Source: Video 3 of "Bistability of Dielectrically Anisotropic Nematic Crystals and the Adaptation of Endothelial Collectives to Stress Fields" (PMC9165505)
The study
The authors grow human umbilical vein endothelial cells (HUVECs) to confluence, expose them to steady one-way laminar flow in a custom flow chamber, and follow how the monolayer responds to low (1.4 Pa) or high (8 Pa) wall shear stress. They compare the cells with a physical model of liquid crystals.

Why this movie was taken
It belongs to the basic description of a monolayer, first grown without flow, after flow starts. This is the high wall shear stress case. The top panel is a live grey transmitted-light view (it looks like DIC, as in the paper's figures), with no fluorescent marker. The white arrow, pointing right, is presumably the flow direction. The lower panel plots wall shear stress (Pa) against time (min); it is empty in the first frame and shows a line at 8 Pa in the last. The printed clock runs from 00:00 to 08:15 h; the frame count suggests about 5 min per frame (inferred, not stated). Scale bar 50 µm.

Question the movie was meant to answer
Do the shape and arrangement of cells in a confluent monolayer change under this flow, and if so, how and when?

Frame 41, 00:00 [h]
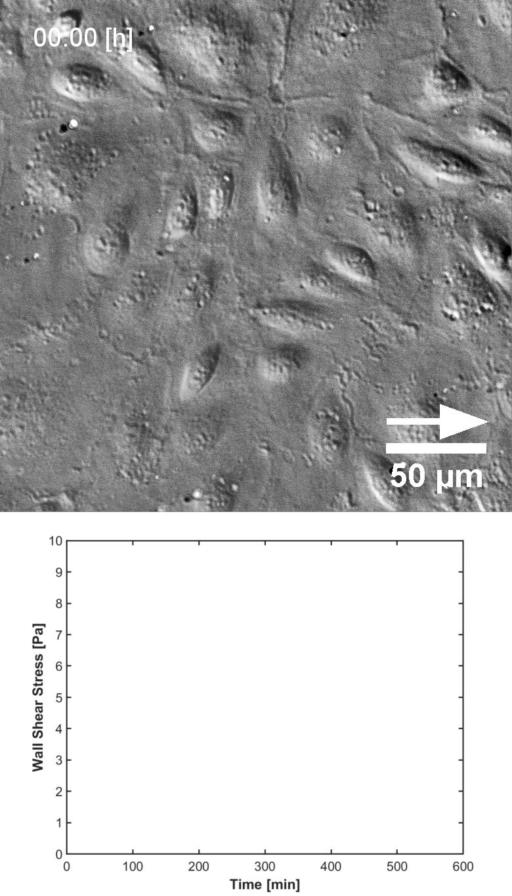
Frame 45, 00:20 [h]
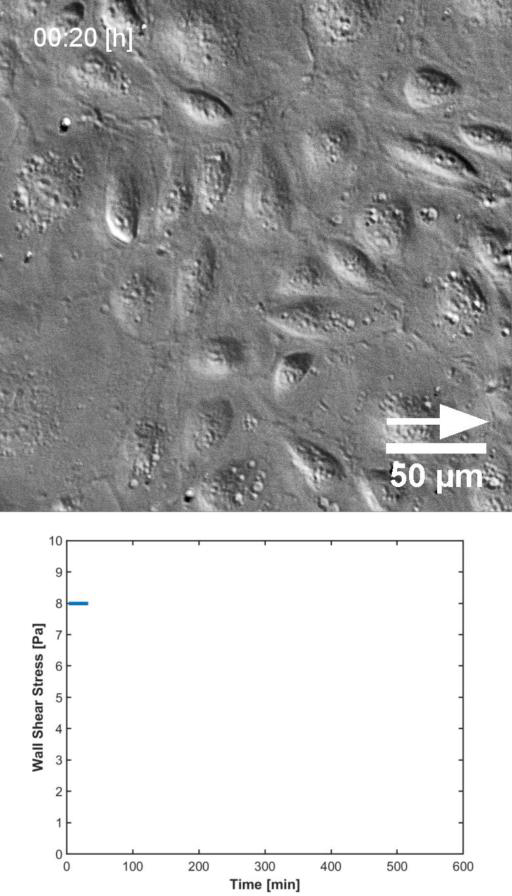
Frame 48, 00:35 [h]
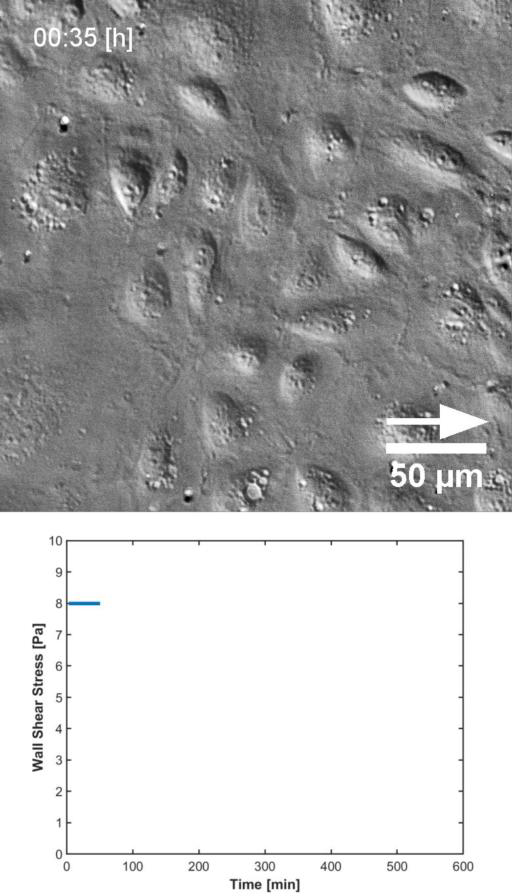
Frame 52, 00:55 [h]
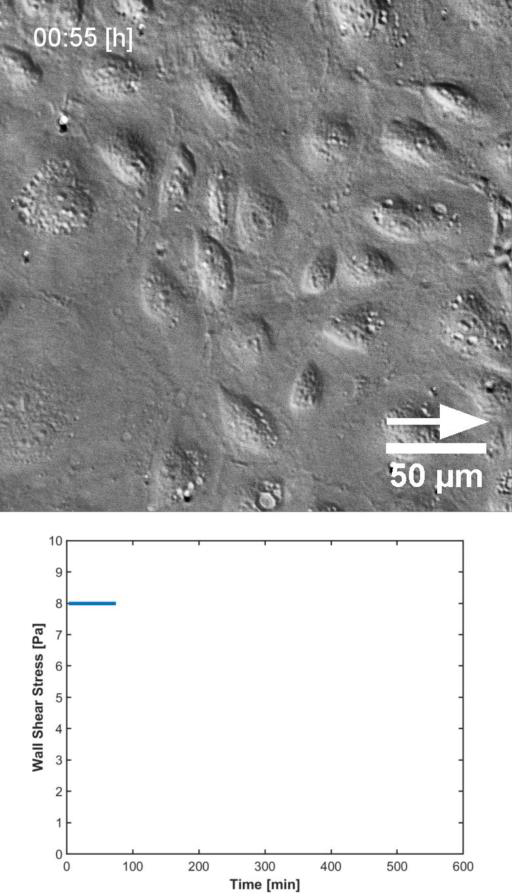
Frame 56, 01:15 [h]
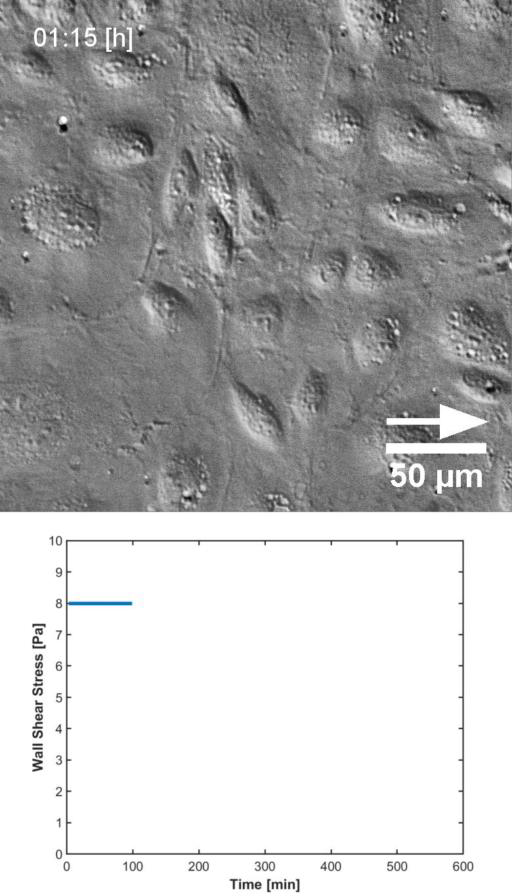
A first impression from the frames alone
The confluent sheet gradually orders across the flow at 8 Pa. Seen: cell bodies share no axis at 00:00. Crosswise bodies form a loose row by 03:55, and most readable bodies and long borders run across flow by 08:15, with no lasting gap visible. Established: confluent endothelium is usually described as aligning with flow at moderate shear, so a crosswise state is notable. Inference: a shear-dependent collective response. This single field has no static control, so spontaneous ordering is not excluded here.

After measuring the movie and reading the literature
Strong flow turns blood-vessel cells crosswise
In two of two movies that begin strong steady flow (8 Pa) on a sheet of human vein lining cells, the sheet turns crosswise to the flow within about eight hours; this is the source paper's own headline result and was reported for these cells before it.

The first reader saw a confluent endothelial sheet lose its mixed orientation and line up across the flow at 8 Pa. That is right. The order measure (-1 across, +1 along) stays near zero for 1.5 to 2 h, then moves to about -0.30 near 4 h and -0.45 at the end. From first to last six frames it goes from -0.03 to -0.40, in both halves of the field and in 51 of 58 blocks; 7 blocks went the other way. The measure flips sign when a frame is rotated and gives about zero for simulated DIC of randomly oriented cells, so diagonal DIC shading does not explain it.

What the movies cannot test comes first: there is no matched static DIC control, the flow was not rotated relative to the chamber, and flow uniformity and mechanism are not visible. The static nuclei (S1) show no trend over 42 h, but two of 13 time points lean slightly crosswise and the nuclear measure had no positive control, so this is weak support.

Two of two movies that start 8 Pa on a confluent sheet turn crosswise. S6 goes from +0.15 to about -0.38 by 8 h. S5 is already crosswise when 8 Pa ends and leaves that state at 1.4 Pa. A 1.4 Pa sheet (S2) drifts only weakly along the flow, with 23 of 58 blocks going the other way. Order does not follow shear at once: S6 kept gaining crosswise order for hours after the step-down, and S5 held it for about 5 h. Sparse cells (S4) do not lie crosswise by eye, which suggests, but does not prove, a collective response.

None of this is new. The source paper states it in its abstract and results and plots it in Figure 1e-g from VE-cadherin outlines, about 45 to about 80 degrees in 152 cells from three experiments, with the same flat first two hours. Figures 2d, 4i-l and S5a show it again, S5a with the same persistence after step-down. HUVECs outside their preferred shear range were reported misaligned or perpendicular in 2015. Context changes the outcome: low VEGF-A, shear gradients in lymphatic cells, and loss of order in porcine arterial cells at 8 Pa.

The clock and the plotted shear line disagree by about 20%. Figure S12, the full alignment dataset, was read only as a caption. Verdict: real, correctly interpreted, and the stated subject of the paper.

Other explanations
1. Spatial shear gradient or chamber guidance, not shear magnitude (4%). For: a gradient turns lymphatic cells crosswise while uniform 5 Pa aligns them with flow. Against: the paper states fully developed laminar flow and reports the other axis at 1.4 Pa. Not testable in the movies.
2. Spontaneous ordering without flow (2%). For: no static DIC control here. Static nuclei (13 time points, 302-505 nuclei each) reach -0.101 and -0.084, just over 2 SEM crosswise, at two points. Against: they show no trend and end at +0.060; static culture is isotropic in Fig. 1a and the Fig. S1 caption. Limit: the nuclear measure was not tested on an ordered case, so this null is weak.
3. DIC shading artefact (1%). For: a diagonal bias is visible (sin2 about 0.4 early). Against: it is present from the first frame and does not lie on the crosswise axis, simulated random cells give about zero, and VE-cadherin outlines agree.
4. Late dark spot, drift or overlay (<1%). The spot and text were masked in a check and the change remained.

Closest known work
Nearest: PMC9165505 (source, opened): the same result and movie, quantified. Nothing is left as new.
PMC4337723 (passage opened): HUVECs, 16 h at 2-60 dyn/cm2; aligned with flow at about 10-20, 'misaligned or oriented perpendicularly' outside it, citing perpendicular alignment under very high shear (Viggers 1986, Dolan 2011 and 2012; not opened). Same: cells and crosswise state. Differs: nuclear angle at one time, up to 6 Pa, no live movie in that passage.
PMC7960671 (passages opened): perpendicular with 0.5 ng/ml VEGF-A at 0.2 and 2 Pa, along flow at 2 Pa without it. Differs in trigger.
PMC7005002 (passages opened): lymphatic cells crosswise in a shear gradient over 24 h. Differs in cell type and cause.
PMC8551710 (passages opened): porcine arterial cells at 8 Pa for 48 h lose elongation and order. Same stress, different outcome.

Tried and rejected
A first multi-scale orientation script returned nothing; a smaller one was used. My first use of the S6 bootstrap as an 8 Pa result was wrong: its late window, frames 78-83, falls after the step-down, so frame 65 is used instead. The S1 nuclear test had no positive control. S4 was judged by eye only. Whole cells were not segmented because borders are unreadable in many DIC frames, so cos2 is not comparable in size to the paper's angles. Whether S3, S5 and S6 come from separate cultures was not tested.

